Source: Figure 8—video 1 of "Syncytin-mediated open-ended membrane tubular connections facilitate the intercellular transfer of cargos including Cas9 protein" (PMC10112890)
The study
The authors grow human donor and acceptor cell lines together and test whether, and how, proteins such as Cas9 pass between cells. One protein they examine is syncytin-2, a membrane fusogen of retroviral origin known from trophoblast cell fusion in the placenta.

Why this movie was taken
It is the knockdown condition, for comparison with co-cultures using unmodified MDA-MB-231 acceptors. Donors are HEK293T cells stably expressing SBP-Cas9-GFP with gRNA (green) and Myc-streptavidin-CD63-mCherry (red, endosome-related vesicles). Acceptors are MDA-MB-231 cells with syncytin-2 knocked down by CRISPRi; they carry no Cas9-GFP. Purple is fluorescent wheat germ agglutinin, which labels both cell types and mainly marks the surface and endolysosomes of MDA-MB-231. Blue is Hoechst (nuclei). The acceptors also carry a reporter plasmid with mCherry, so red inside them may come from that. Single merged panel, live Airyscan confocal. The methods give one image every 2 min for several hours; no clock is printed. Scale bar 10 µm.

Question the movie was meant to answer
When a donor and a knockdown acceptor cell touch, what happens at the contact over time, and does donor-labelled material appear in the acceptor?

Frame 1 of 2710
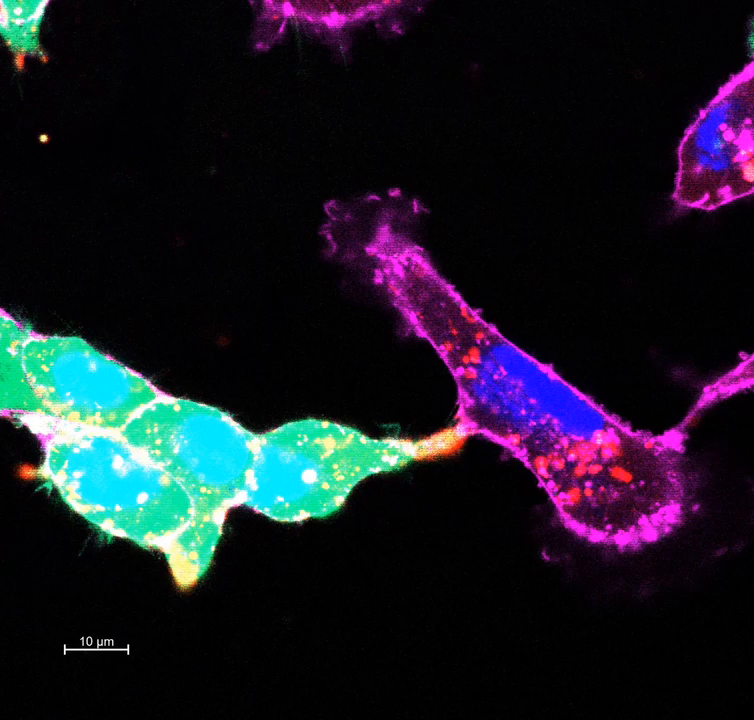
The system is a co-culture in which HEK293T donors could pass Cas9 to MDA-MB-231 acceptors through direct contact. In the donors, the SBP tag on Cas9-GFP can bind streptavidin on CD63, tethering some Cas9 to endosome-related membranes. Puncta carrying both labels fit this, while much Cas9-GFP remains diffuse. Because membranes do not merge unaided, cytoplasm could pass only if a fusogen or another process opened the touching surfaces. Syncytin-2 fuses trophoblasts in the placenta, so depleting it in the acceptor asks whether contact can still become an open connection.

Contact already exists. The outermost donor of a cluster extends a tapering process onto the acceptor's flank beside its nucleus, where the acceptor's WGA-labelled surface is drawn into a small peak, suggesting adhesion under tension. The process's tip is rich in CD63-mCherry and poorer in Cas9-GFP than the donor body, so CD63 membranes probably concentrate there. The acceptor is elongated with ruffled ends, as motile cells often are, and its cytoplasm shows no clear Cas9-GFP. One vesicle cluster beside its nucleus, away from the contact, has a weak extra signal in the Cas9-GFP channel; overlap of bright labels, lysosomal autofluorescence or earlier uptake could explain it. Its mCherry-positive vesicles cannot be credited to the donor, since the reporter plasmid, or earlier uptake, could supply them. Cas9-GFP crossing the contact would be the more telling sign; one image cannot show whether the membranes are fused or merely touching.

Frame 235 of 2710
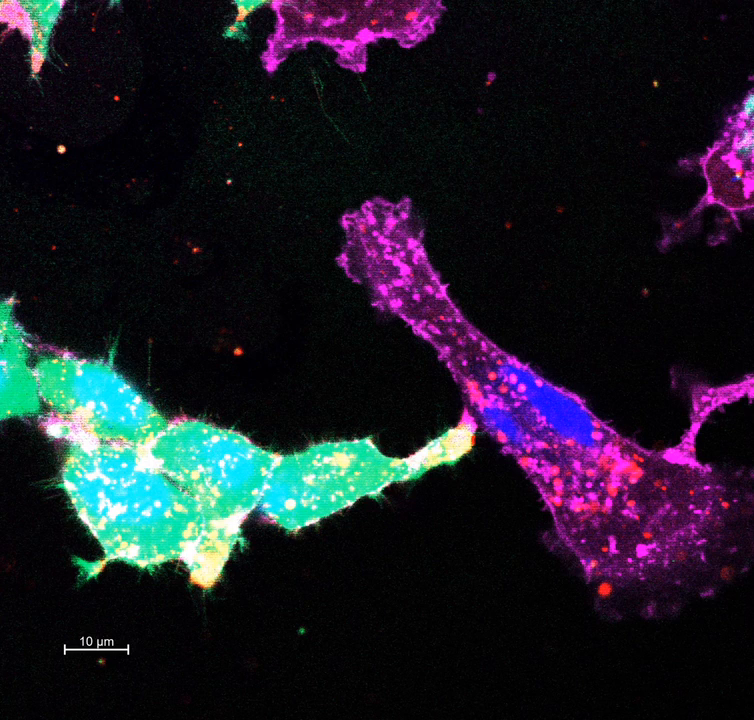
The donor and the syncytin-2-depleted acceptor stay attached, but nothing shows that their cytoplasm has joined. The donor's process still meets the same flank, and a small WGA-rich peak of acceptor membrane remains there. The donor's nucleus eases back by about 1–2 µm while the acceptor's hardly moves, so the adhesion probably resists a gentle pull from the donor. The process's tip has become blunter and now carries Cas9-GFP together with CD63-mCherry. Cas9 on CD63 membranes may have moved into it, but the optical section also moved closer to the substrate, bringing filopodia into view, so my earlier reading of a Cas9-poor tip may hold only for that plane.

Cas9-GFP stops at the boundary, with no visible spread or new puncta just inside the acceptor, as expected if the membranes touch without fusing; a small transfer could go undetected. The acceptor's broad end looks flatter and wider, partly because of the lower plane. Its more numerous WGA vesicles probably include internalized surface glycoproteins, and its mCherry vesicles remain of uncertain origin.

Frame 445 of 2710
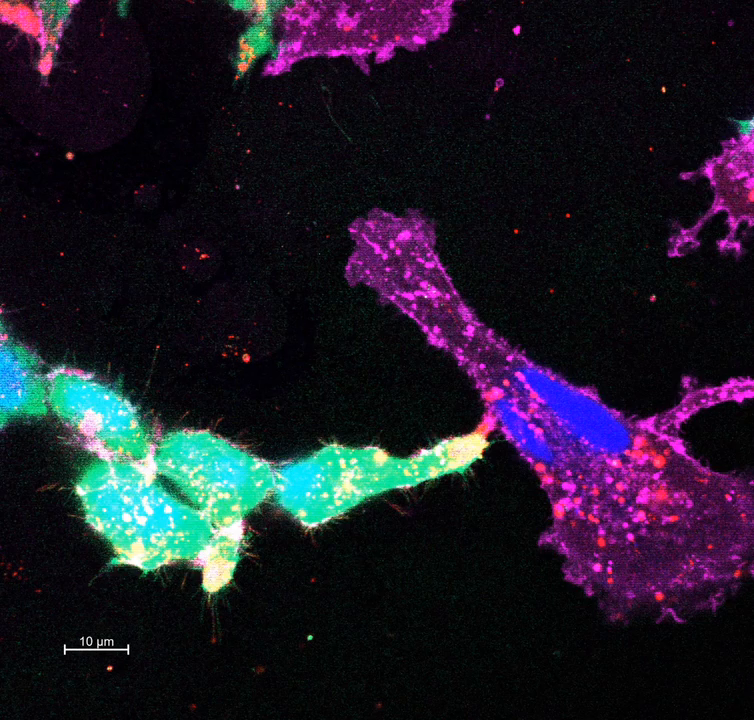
The donor and the syncytin-2-depleted acceptor still behave as two attached but separate cells. As the acceptor's nucleus shifts about 2 µm away, the donor's body and tip move with it and the donor's process keeps almost the same reach. What lengthens is the acceptor's own WGA-rich peak, which is drawn out toward the donor tip. Adhesion is therefore probably carrying tension, yet holding the surfaces together has not visibly opened them: Cas9-GFP still ends at the donor tip. Some mCherry signal now lies in the peak, but without Cas9-GFP it could be donor CD63 or the acceptor's own reporter.

A brief shift to a higher plane showed the acceptor's two nuclear profiles as one continuous mass, so this is probably a deeply folded nucleus, not two nuclei brought together by fusion. In that plane the donor tip again looked richer in CD63-mCherry than Cas9-GFP, supporting a plane effect over Cas9 arrival. The acceptor's vesicles keep rearranging around the nucleus and into its broad, ruffling lamella, consistent with ongoing endolysosomal traffic. One small vesicle, travelling away from the contact, holds a weak core in the Cas9-GFP channel; like the cluster seen at the start, it could be prior uptake or autofluorescence and is not evidence of entry here.

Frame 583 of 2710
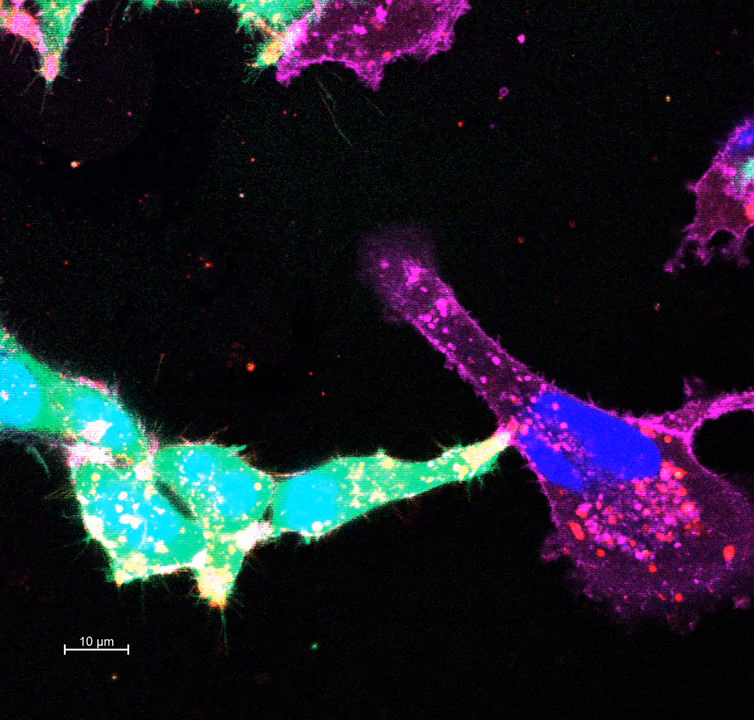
The contact outlasts further movement of the syncytin-2-depleted acceptor, still with no sign of an opening. As the acceptor's body and nucleus creep about 4 µm away, the donor's nucleus hardly moves, but its process reaches forward and tapers from a blunt end into a narrow tip. The acceptor's mCherry-rich peak shortens, and the donor tip now reaches almost to its flank. Actin-driven protrusion, pulling through the adhesion, or both could do this.

Cas9-GFP, CD63-mCherry and WGA overlap at the tip, and Cas9-GFP gets closer to the acceptor only because the donor's own process advances. Closely apposed or overlapping membranes explain this without fusion, and no Cas9-GFP is distinct just beyond the boundary. The acceptor's vesicles gather more tightly beside the nucleus, probably partly because the plane is higher; that plane again joins the nuclear profiles, supporting a folded nucleus.

Another acceptor, at the field's edge, has a Cas9-GFP-like patch near its nucleus. As this interval began, a Cas9-GFP-filled protrusion projected past that cell's outer margin, so the patch is probably part of a donor process overlapping it, though uptake remains possible.

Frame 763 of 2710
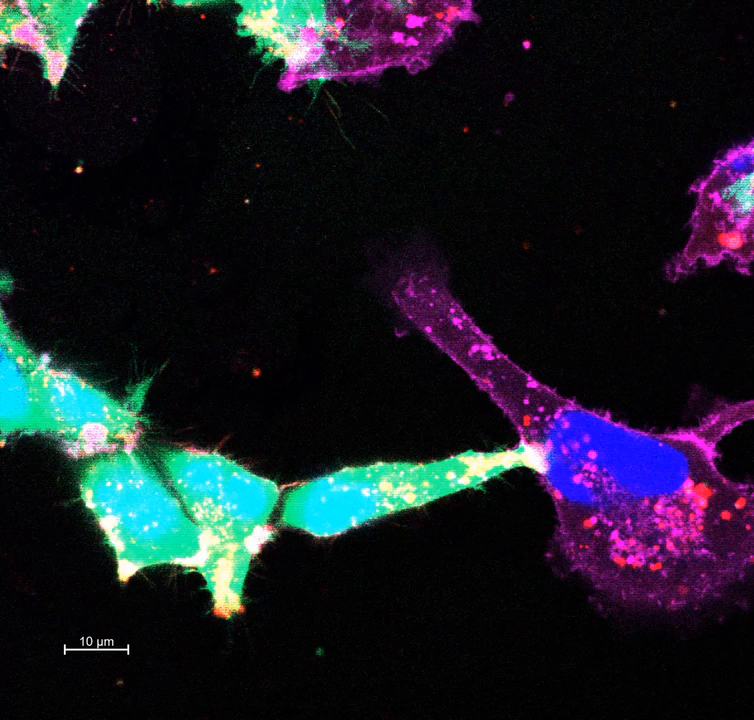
The outermost donor is now leaving its own cluster and moving with the syncytin-2-depleted acceptor, so its adhesion to the acceptor is probably at least as strong as that to its donor neighbour. Its nucleus and body advance about 3 µm, much like the acceptor's nucleus, while the neighbouring donors barely move. A gap bridged by thin strands opens behind it, and its process slims. Traction by the acceptor, the donor's own crawling, or both could drive this.

The acceptor's peak has been replaced by a broader patch where Cas9-GFP, CD63-mCherry and WGA overlap against its flank. The surfaces are probably pressed together or interleaved, yet Cas9-GFP remains concentrated there, with no distinct puncta just beyond it. Prolonged, mechanically robust contact has thus not visibly mixed the cytoplasms.

Elsewhere, another donor cluster sends Cas9-GFP-filled fingers across an acceptor; their continuity with the donors suggests overlapping protrusions. The edge acceptor's Cas9-GFP-like patch persists without visibly spreading into that cell's cytoplasm, as an overlapping donor process would, though uptake remains possible.

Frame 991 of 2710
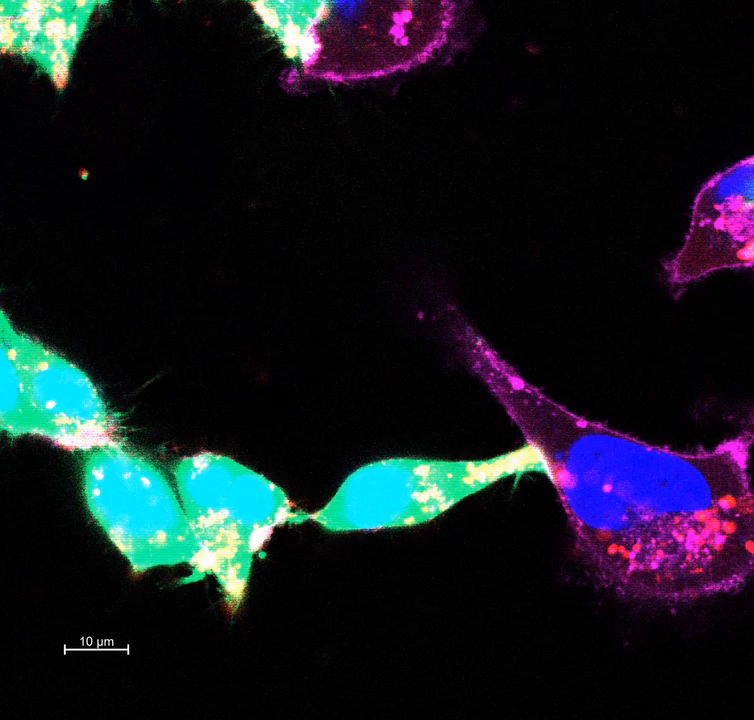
The donor is hauling its body toward the syncytin-2-depleted acceptor. Its nucleus advances nearly 6 µm while the attached tip moves only about 1 µm, so the process shortens. Passive towing alone would not do that; the donor probably contracts or crawls against the adhesion. A thin strand still ties its tapered rear to its old neighbour, whether retained or regrown.

At the contact, a fringe carrying Cas9-GFP briefly spread over the acceptor's flank, then was lost as the interface became a flatter, WGA-lined boundary. It was probably a donor protrusion overlapping the acceptor, although the plane also rose. WGA- and mCherry-positive vesicles lie just inside the acceptor without clear Cas9-GFP, so no opening is evident.

At the edge acceptor, a Cas9-GFP- and CD63-filled arm runs across the nuclear region and, for a while, spreads a filopodium-bearing fan past the cell's free margin. That is how a motile donor process from outside the field would behave, not an engulfed fragment. The arm then vanishes in the higher plane, as do the other cluster's fingers, so it probably lies beneath the cell.

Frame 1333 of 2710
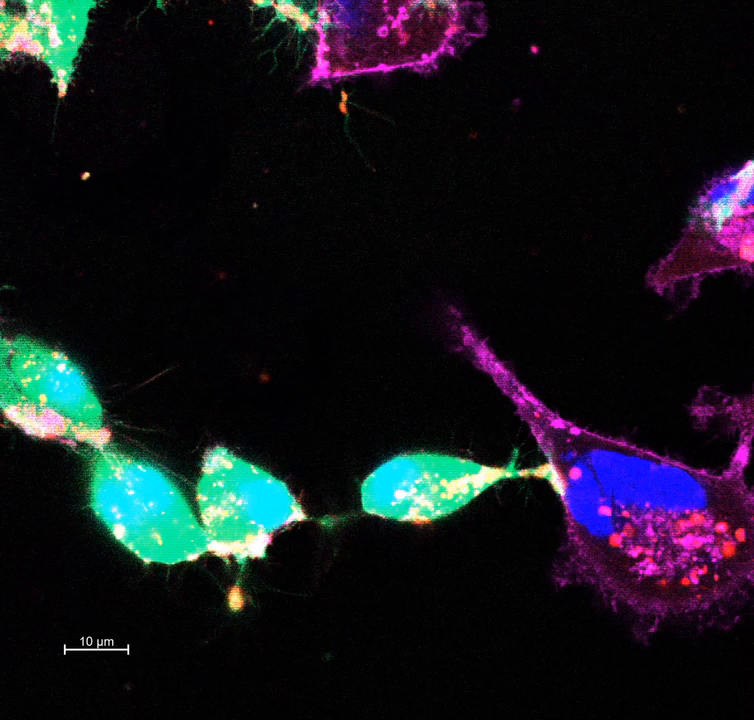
The donor is pulling in its rear and becoming more compact, while its link to the syncytin-2-depleted acceptor thins without breaking. The tail retracts about 7 µm and the nucleus advances only about 3 µm. A low, filopodium-like remnant stays in the gap, so adhesion toward the old cluster has probably weakened first. The front process narrows from about 3.6 µm to roughly 1 µm and puts out small side protrusions, but its end stays spread along some 6–8 µm of the acceptor's flank. A thin neck behind a broad contact fits adhesion holding while contractility or tension draws the neck out; the changing plane contributes.

Cas9-GFP and CD63-mCherry still fill the strand up to the acceptor's flank. Neither the acceptor's cytoplasm nor its WGA-positive vesicles near the contact gains clear Cas9-GFP, so a narrow bridge need not be an open one. The nuclear crease returns in the lower plane, again fitting a folded nucleus.

A neighbouring donor's process shrinks to a thread ending in a vesicle-rich bulb, as in a retracting protrusion.

The edge acceptor's Cas9-GFP-like material is absent even in a low plane midway, then reappears as a streaked band entering from beyond the cell's outer margin. Withdrawal and return of a donor process explain this better than uptake.

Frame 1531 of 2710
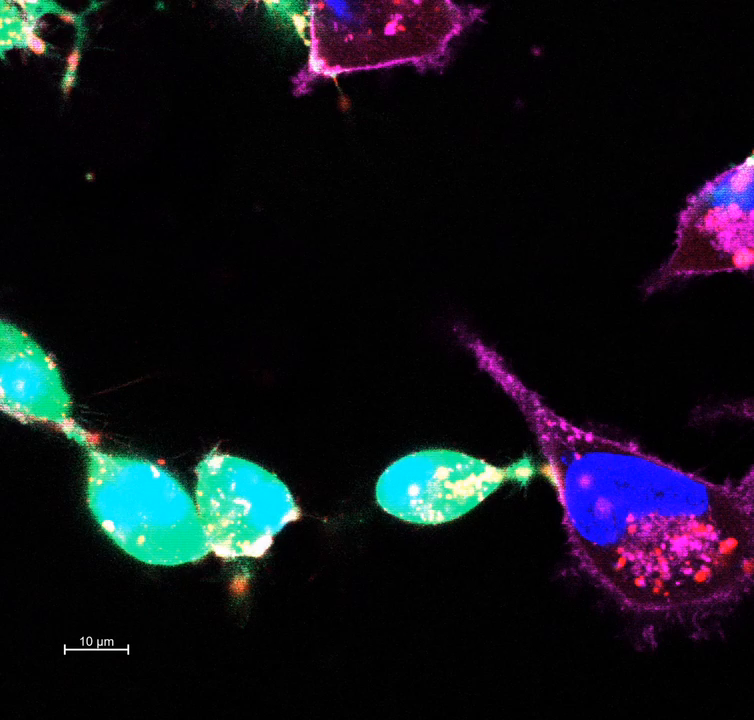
The donor rounds up while still tethered to the syncytin-2-depleted acceptor, and their contents stay visibly separate. Its rear advances about 2 µm, but the acceptor's flank hardly moves, so retraction or contractility in the donor explains this better than towing. The link becomes beaded: a Cas9-GFP-rich swelling bearing small protrusions sits between the donor body and a small patch on the flank. The dim stretch before that patch could be real thinning or a strand dipping below the rising plane, so I cannot call it a break.

The acceptor still shows no distinct Cas9-GFP beyond the contact. Its nuclear crease fades again, supporting a folded nucleus.

In the donor cluster, the outermost cell withdraws about 5 µm, stretching its junction into a CD63-rich neck that holds.

The edge acceptor's Cas9-GFP-like patch briefly fans out past the cell margin, then shrinks almost to nothing as the plane rises. That favours a motile donor protrusion beneath it over uptake.

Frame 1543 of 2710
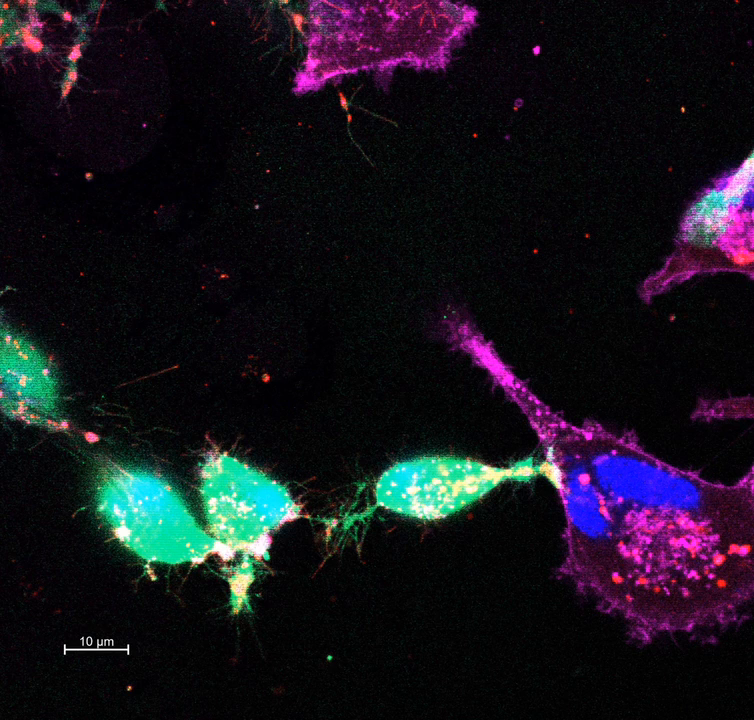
The cells did little in this short interval; the optical section dropped abruptly toward the substrate and shows how they are anchored. The donor's link to the syncytin-2-depleted acceptor is continuous there, so its dim stretch last time was a strand dipping below the plane, not a break. Cas9-GFP and CD63-mCherry run along it to a WGA-rich patch on the acceptor's flank, with no distinct Cas9-GFP beyond, so the contact still looks adherent but unopened.

Behind the donor, branched, Cas9-GFP-containing fibres spread across the gap toward its old neighbour. They are probably retraction fibres or filopodia holding its rear, so I earlier underrated its remaining attachment.

The acceptor's nuclear crease reopens with the lower plane, again fitting one folded nucleus. The edge acceptor's Cas9-GFP-like patch reappears at the same moment, so its recent shrinkage was largely optical. In this plane it is a broad fan on a band that continues to the cell's outer margin, where Cas9-GFP lies outside the cell, so a donor protrusion spread beneath it is the better reading.

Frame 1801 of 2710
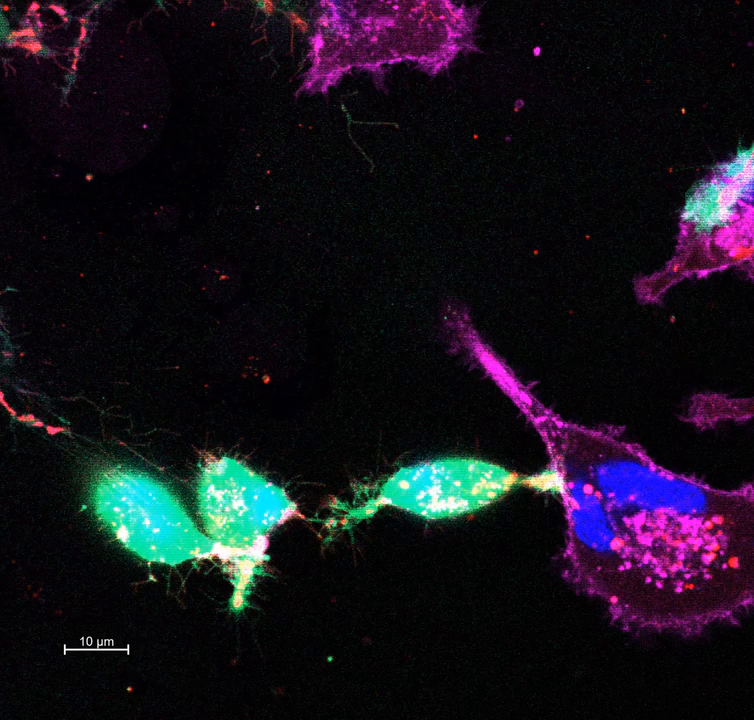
The donor is settling against the syncytin-2-depleted acceptor, filling out its foothold without visibly opening it. Its body advances almost 3 µm toward the flank, which moves only about 1 µm, so the link shortens. The last few micrometres of the link thicken from about 2 to 3 µm into a broad foot behind a CD63-mCherry-rich neck, while the strip touching the flank stays about 4–5 µm wide. At its rear, the branched fibres gather into a thicker Cas9-GFP-filled tail, so the donor probably stays anchored at both ends, using those adhesions to reshape itself.

Cas9-GFP, CD63-mCherry and WGA overlap at the foot, as tightly pressed or interleaved membranes would. Several WGA/mCherry-positive vesicles sit between contact and nucleus without clear Cas9-GFP, so ordinary endolysosomal traffic explains them better than delivery.

Elsewhere, a donor leaves the field and its CD63-rich strand recoils about 4 µm from the cluster, leaving fine fibres: the neck I described as holding is now retracting. The edge acceptor's Cas9-GFP-like patch enlarges into a fan whose own ragged, spiky edge reaches past the cell margin, as a crawling donor protrusion would; uptake is now the less likely reading.

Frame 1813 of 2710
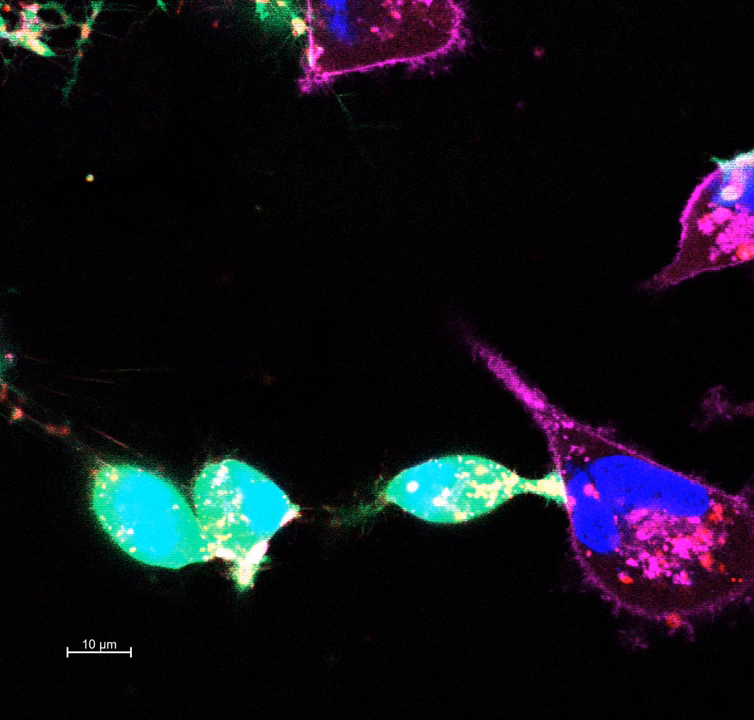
The cells barely move; the optical section jumps upward and cuts the donor's link above its substrate-hugging membrane. Here the link is a thick, continuous neck packed with Cas9-GFP and CD63-mCherry, probably including CD63-bound Cas9, so the narrower, CD63-richer neck I described was partly a matter of plane. The lower foot's blurred overlap with WGA resolves into a nearly straight acceptor boundary where Cas9-GFP stops. That favours tightly pressed or interleaved membranes over an opening, with syncytin-2 depleted. The vesicles just inside still lack clear Cas9-GFP.

The donor's rear tail and filopodia fade, placing them near the substrate as anchors. The acceptor's nuclear lobes sit closer together, again fitting one folded nucleus.

In the edge acceptor, the broad Cas9-GFP-like patch largely disappears, supporting a low-lying donor protrusion. A compact pale body carrying several labels now lies in a notch of its nucleus, joined by a pale band to Cas9-GFP-positive material and a finger outside the margin. It is probably the rounded end of the same donor process indenting the cell, not a free internal compartment.

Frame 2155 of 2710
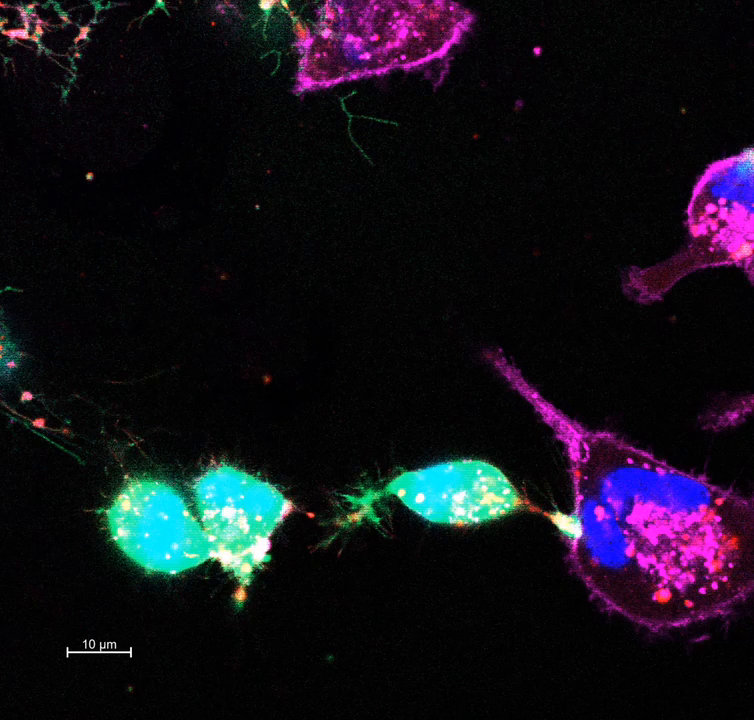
The donor and the syncytin-2-depleted acceptor are being drawn apart, but their adhesion holds and shows no sign of opening. The donor's body barely moves while the acceptor's flank recedes about 2 µm and the attached foot slides roughly 5 µm along it, away from the acceptor's narrow tail. Fine, weakly labelled fibres now span the gap the foot has left, running from the foot toward the base of that tail; they are probably retraction fibres from earlier points of contact. The link stretches from a thick neck to a thin, CD63-mCherry-rich strand ending in a foot that keeps Cas9-GFP. The lower plane exaggerates the thinning, but the lengthening builds gradually, so tension from the acceptor's movement probably contributes. The acceptor's narrow tail also shortens by several micrometres, consistent with rear retraction.

Cas9-GFP still stops at the WGA-lined flank, and the acceptor's vesicles gain none clearly, so a strained, long-lived contact is not enough for visible transfer here.

The donor's rear filopodia fan out near the substrate, probably still anchoring it.

The edge acceptor extends a broader protrusion. Its pale body persisted for much of the interval as part of a string of material reaching the cell's outer margin, then left view beside its nucleus, as a withdrawing or refocused donor process would.

